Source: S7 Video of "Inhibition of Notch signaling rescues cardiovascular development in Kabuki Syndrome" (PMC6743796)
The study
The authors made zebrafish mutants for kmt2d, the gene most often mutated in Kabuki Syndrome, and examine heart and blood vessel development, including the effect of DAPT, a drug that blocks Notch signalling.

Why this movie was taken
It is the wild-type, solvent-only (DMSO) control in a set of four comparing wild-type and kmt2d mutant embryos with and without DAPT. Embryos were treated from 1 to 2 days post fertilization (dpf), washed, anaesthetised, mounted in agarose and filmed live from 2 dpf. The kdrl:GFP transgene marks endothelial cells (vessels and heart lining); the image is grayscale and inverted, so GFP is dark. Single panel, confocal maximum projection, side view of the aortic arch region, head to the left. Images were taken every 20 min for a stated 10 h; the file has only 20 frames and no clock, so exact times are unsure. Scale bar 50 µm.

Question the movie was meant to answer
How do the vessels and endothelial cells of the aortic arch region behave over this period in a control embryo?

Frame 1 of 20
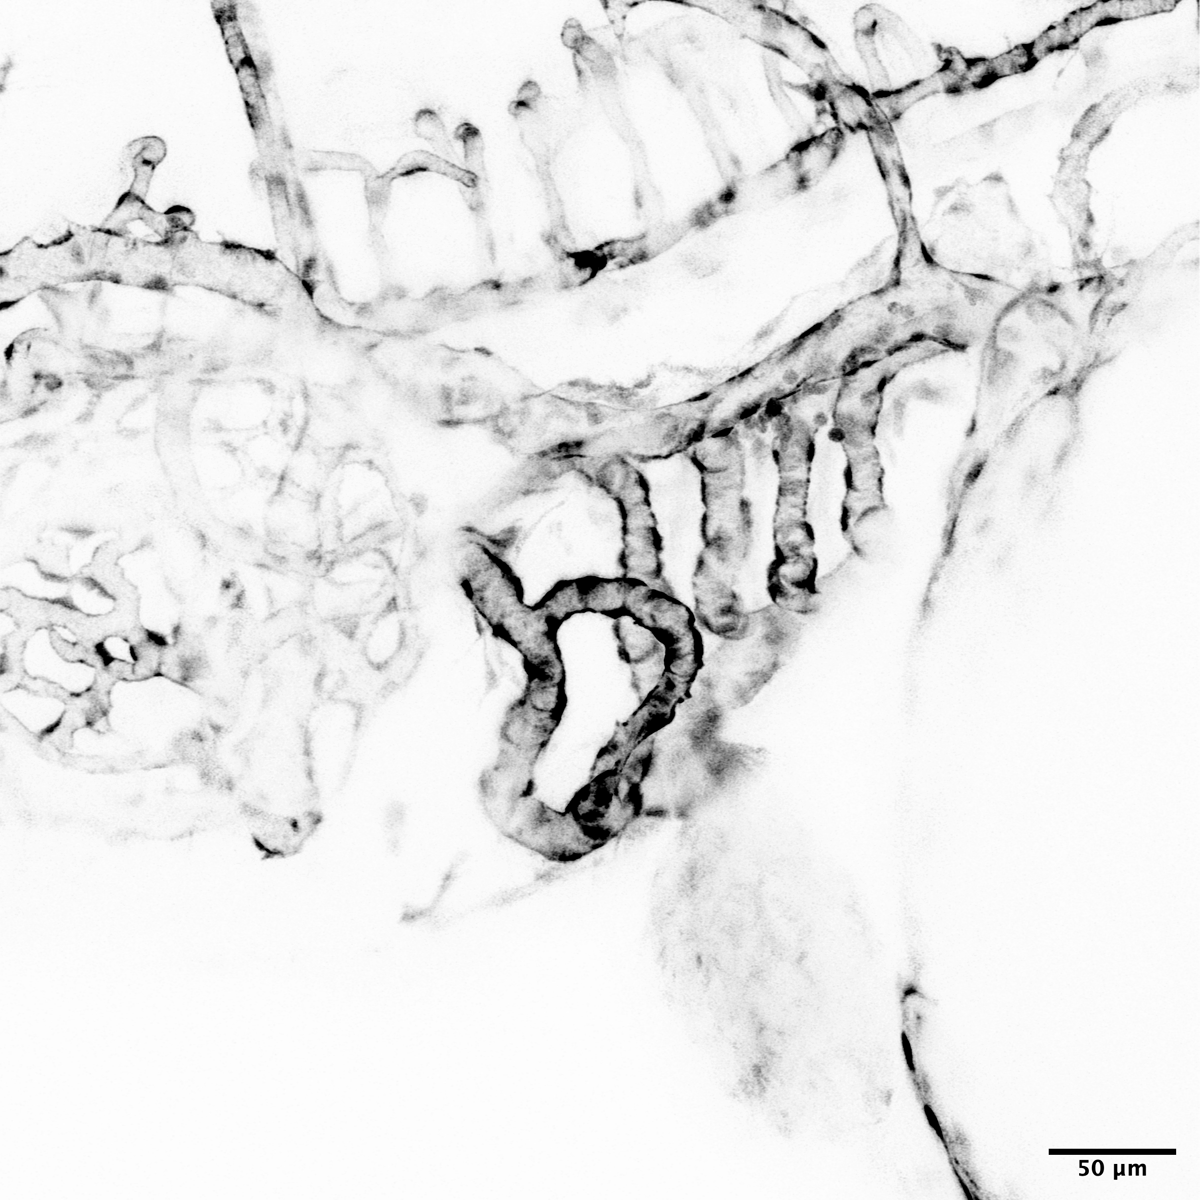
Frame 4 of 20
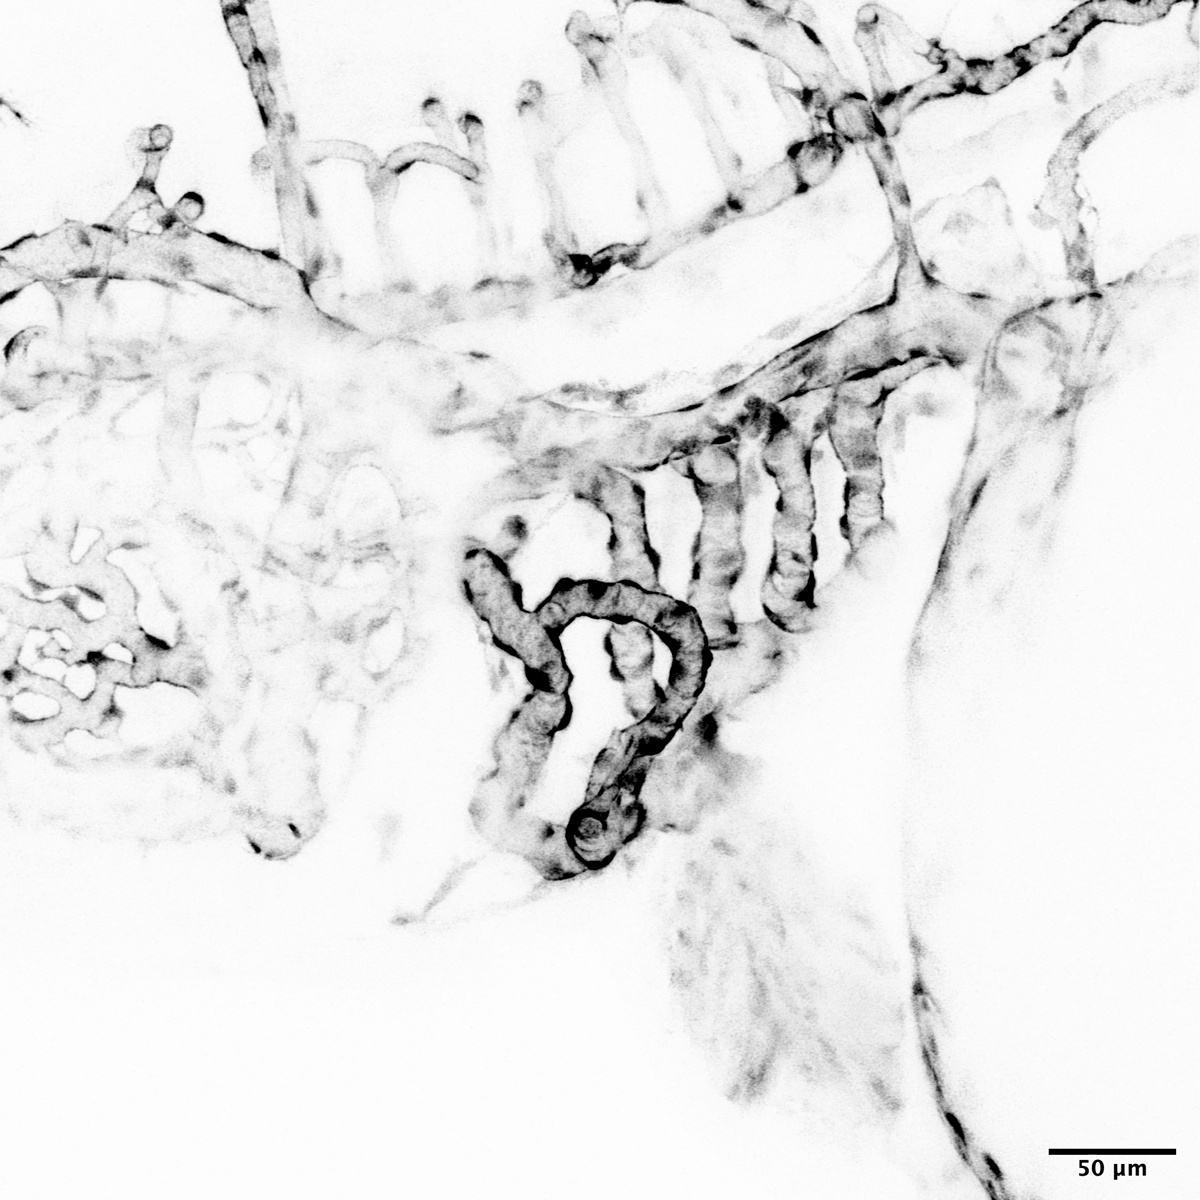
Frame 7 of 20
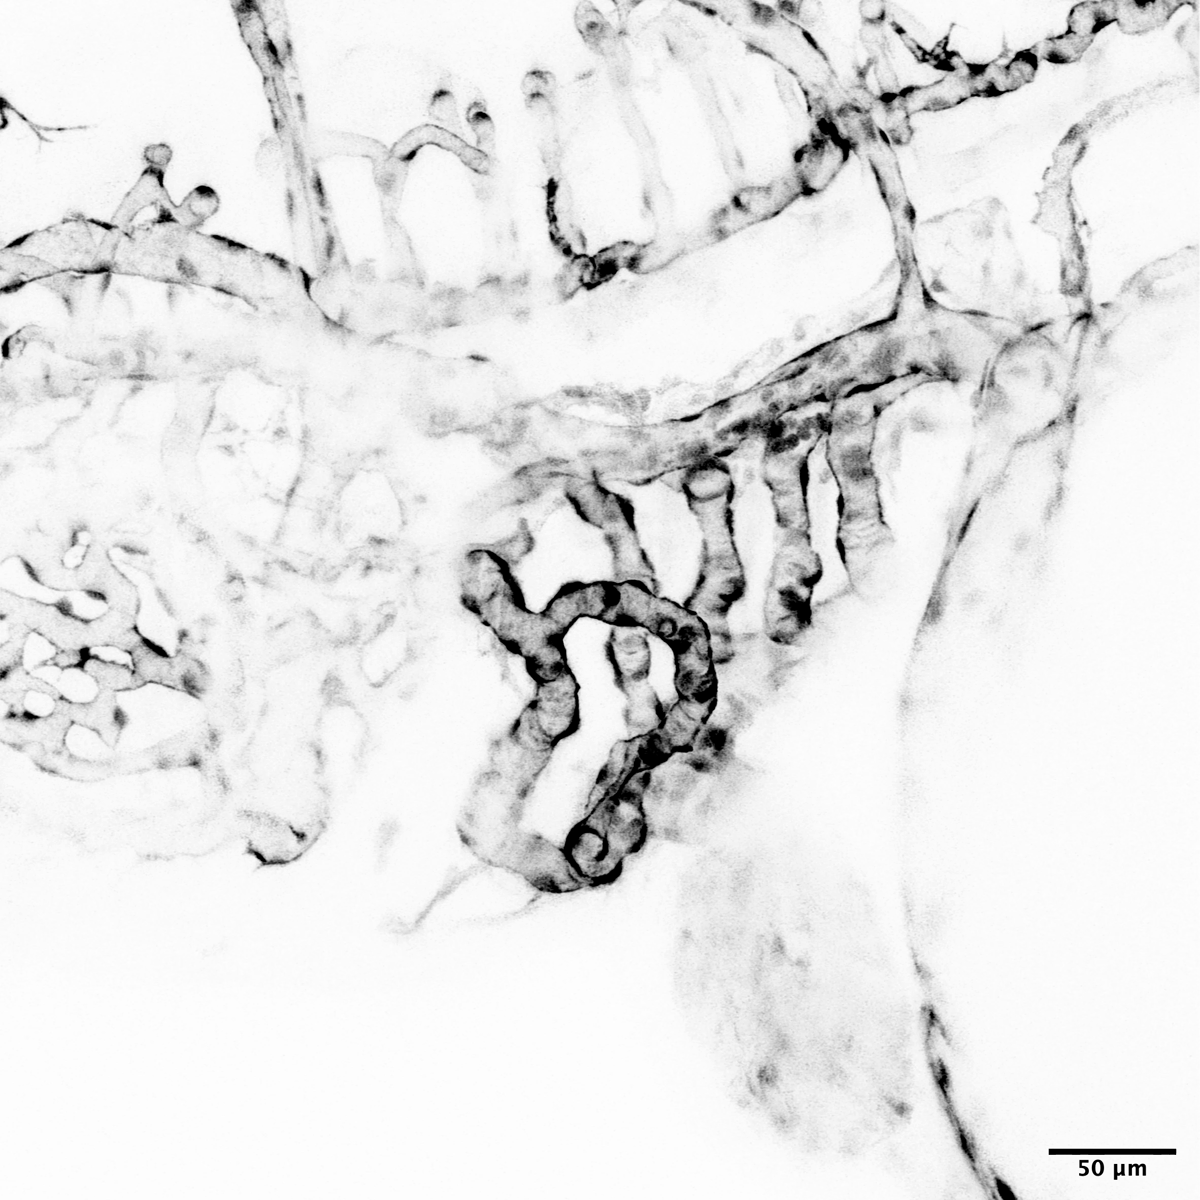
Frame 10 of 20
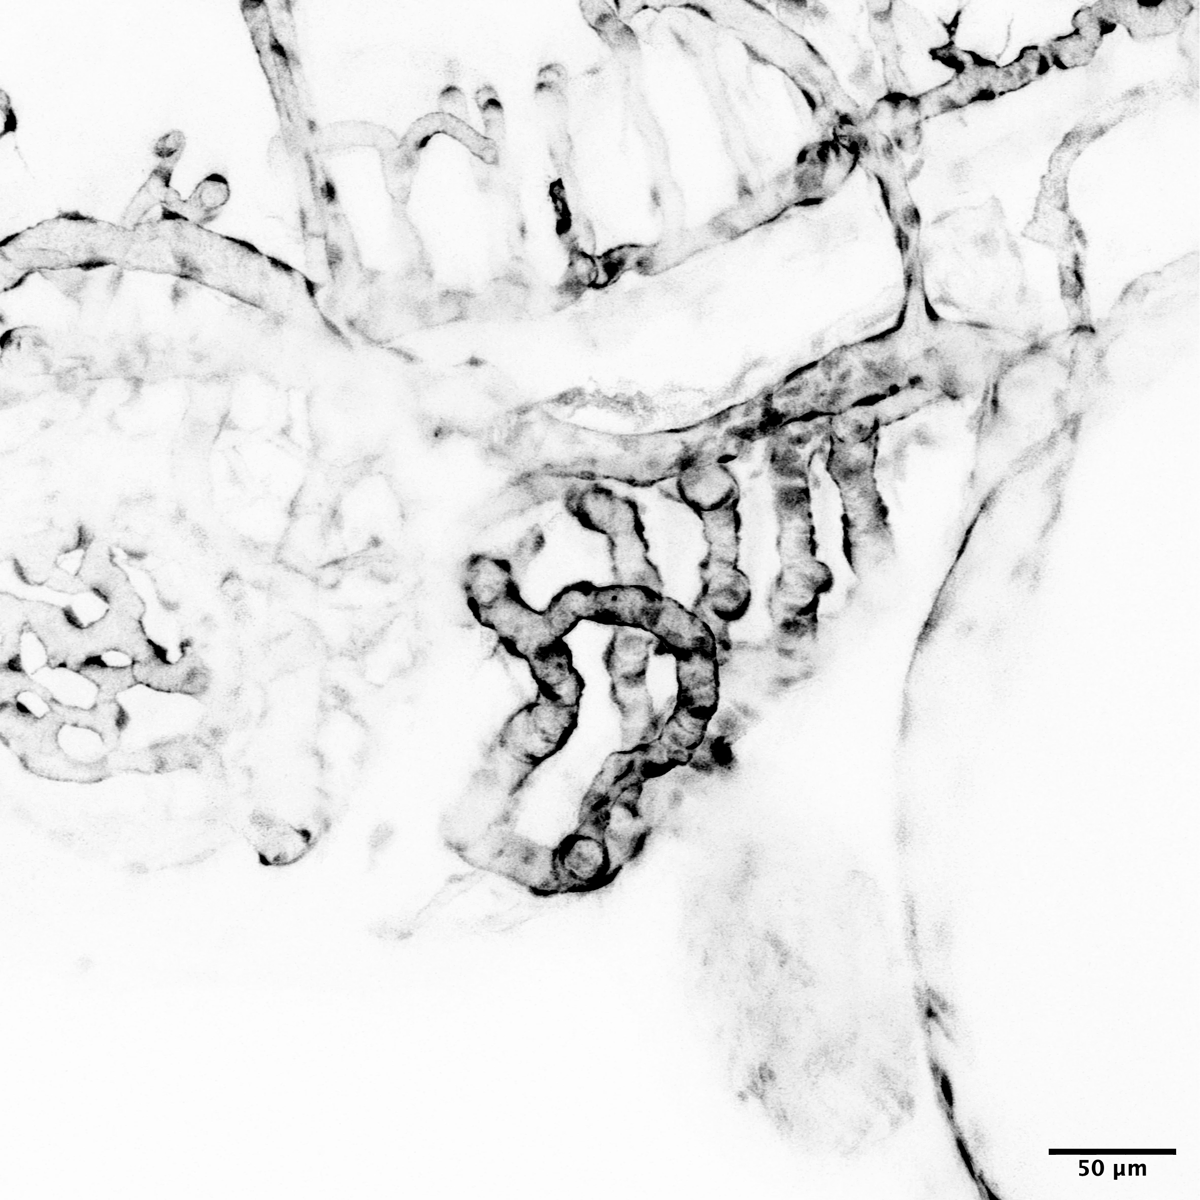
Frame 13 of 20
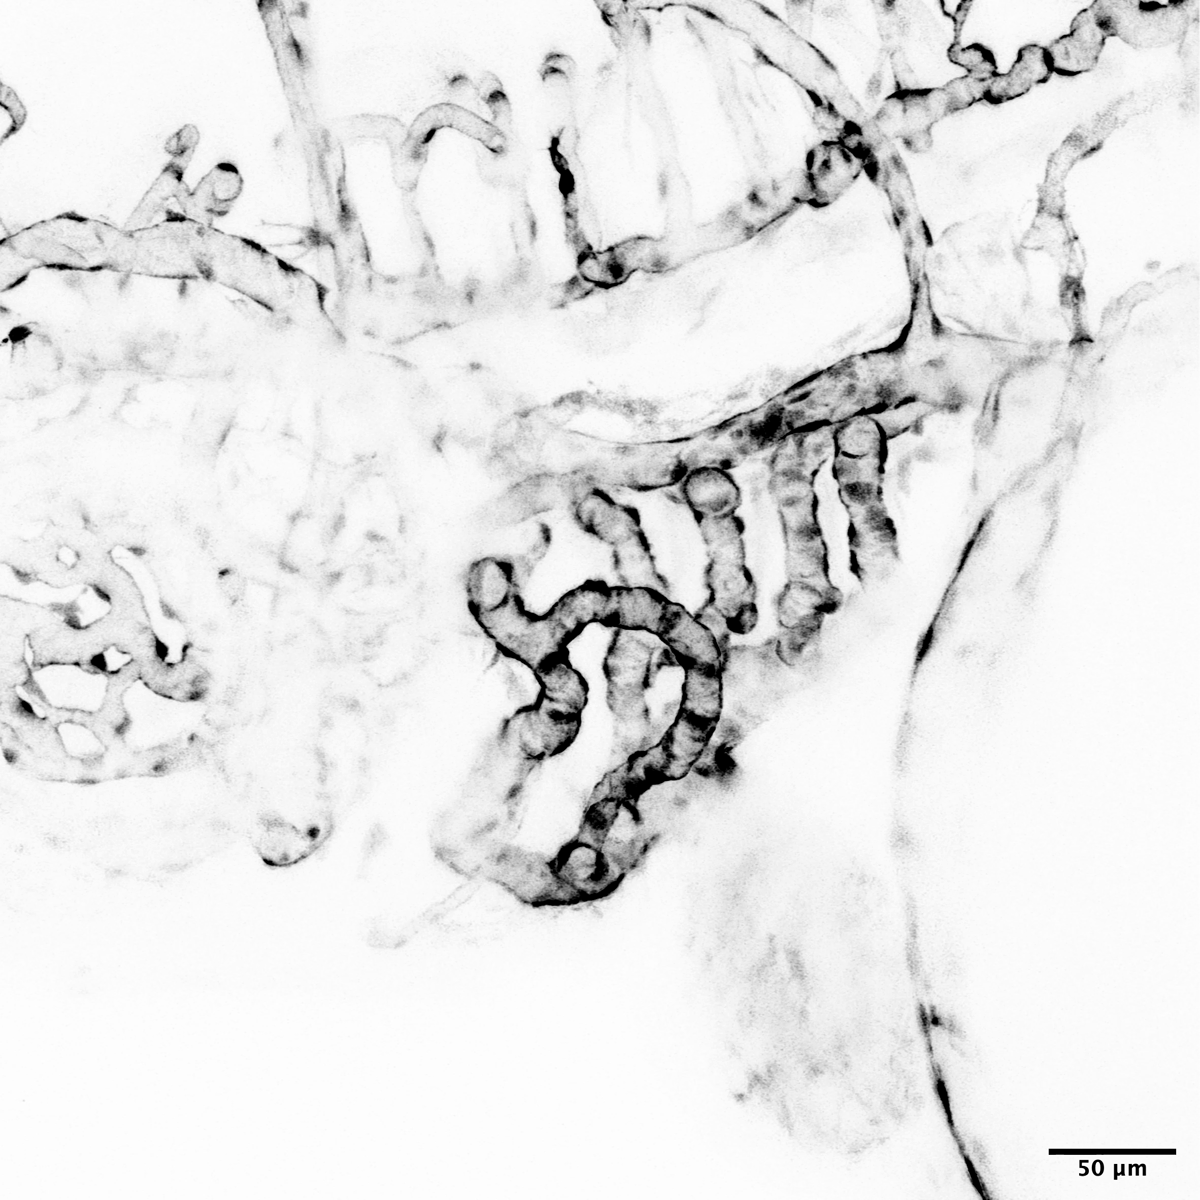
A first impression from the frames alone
Rounded kdrl:GFP cells seem to shift from the gaps between the arch tops to over the large vein, and then backward. Seen: in frames 1-7 rounded cells cluster beneath the vessel, between the upper ends of the second to fourth posterior arches. From about frame 8 more of them overlap the vessel, and in frames 16-20 discrete round cells also lie just behind the fourth arch. Known: thymus-seeding progenitors leave vessels near here at about this stage, so they should end up outside the vein. Inference: if the shift is real, it runs opposite to simple homing. The cells could be re-entering the vein, crawling on its wall, or being replaced by new arrivals. The cells could be progenitors, GFP-loaded macrophages or rounded endothelial cells.

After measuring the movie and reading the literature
Vessel outruns the cell group in flat view
Round glowing cells that seem to move from below a large head vessel onto it do not climb in the image; everything drifts downward and the vessel drifts fastest, so it comes to overlap them.

Early in thymus formation, blood progenitors leave vessels near the tops of the posterior arches and gather in nearby tissue. In this control embryo a group of round kdrl:GFP cells lies at about that site. The first reader saw it pass from below a large vessel to over it and asked whether cells were returning to the vein.

What could not be tested comes first. The movie is a flat projection with one reporter and widely spaced frames, so no cell can be placed inside or outside the vessel or followed. One test also went against my first reading: I had found the group fixed to the arches, but arch boxes free of the group drift faster, 2.65 px per frame on average, and differ among themselves. The group is therefore not shown to be stationary.

The relative shift is real in this one embryo. The group's centre goes from just below the vessel to within its outline in all 27 analysis settings. It lags the ventral wall by 1.21 px per frame (95% 0.80-1.61), about 9 µm in all. Yet the cells do not rise in the image. Everything here drifts downward: the group at 1.6-1.9 px per frame, the vessel walls at 3.05 and 3.51. Pasted discs of known speed confirm that the method would have followed cells moving with the wall. Four nearby regions drift at 1.36-2.42, which brackets the group. The simplest account is that the vessel descends across a slower group at another depth. A real dorsal movement of up to about 6 µm against the arches remains possible.

No backward movement of the group was found (0.19 ± 0.16 px per frame). One to three cells do appear behind the fourth arch in later frames, but they change from frame to frame and cannot be linked to it.

Similar groups appear in 3 of 5 other movies, one wild type and two mutants, and none of the three shows the shift. In S3, cells measured below the wall in 35 of 35 frames, with an imperfect wall track.

The paper passages and Figs 5, 9 and 10 do not discuss these cells. The nearest opened paper, a review of fish thymus development, places progenitors in the mesenchyme outside the head vein. Their identity here is inferred. Nothing biologically new is claimed.

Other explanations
1. Part of the shift is real dorsal cell movement within the tissue, outside the vessel (about 20%). For: 6 µm lag against the arch shafts. Against: the arches lengthen, boxes disagree (1.69-3.63), and surrounding tissue drifts at similar rates to the cluster (1.36-2.42 in four regions). 

2. Re-entry into the vein or crawling on its wall (about 5%). For: late overlap. Against: no movement with the wall, no depth evidence of entry, S3 cells stay below. 

3. Replacement by new arrivals in one place (about 40%, compatible with the main explanation). For: arrangement changes each frame. Against: nothing direct, no tracks. 

4. Rigid stage drift only: excluded as sole cause, since regions drift differently; tilt not excluded. 

5. Identity: macrophages about 20%, rounded endothelium about 10%; one reporter cannot decide.

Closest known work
Nearest opened: PMC6747487 (passages), review: progenitors migrate through mesenchyme into the fish thymus; recent emigrants do not enter the primary head sinus and use the same paths in reverse. Same: region and cells outside the vein. Differs: a review, later emigration, no vessel descent. PMC5840141 (passages): live imaging of zebrafish thymus colonization, 2.5-5 dpf; close in stage and method. PMC7847271 and PMC10114070 (not opened): arch artery formation. Left as new: nothing biological; only a caution that vessel descent in a projection can mimic cell re-entry.

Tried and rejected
Rejected: registration to frame 1 (unstable); minimal-path wall tracing (jumped onto arches); blob counts as main evidence (wall nuclei); my claim that the cluster is fixed to the arches to within 1-2 µm, withdrawn after cluster-free boxes. Template tracking of the cluster gave 41 px and of arches 50-89 px, also larger than the cluster. Comparing S3 wall and cells at different x was replaced by matched x.

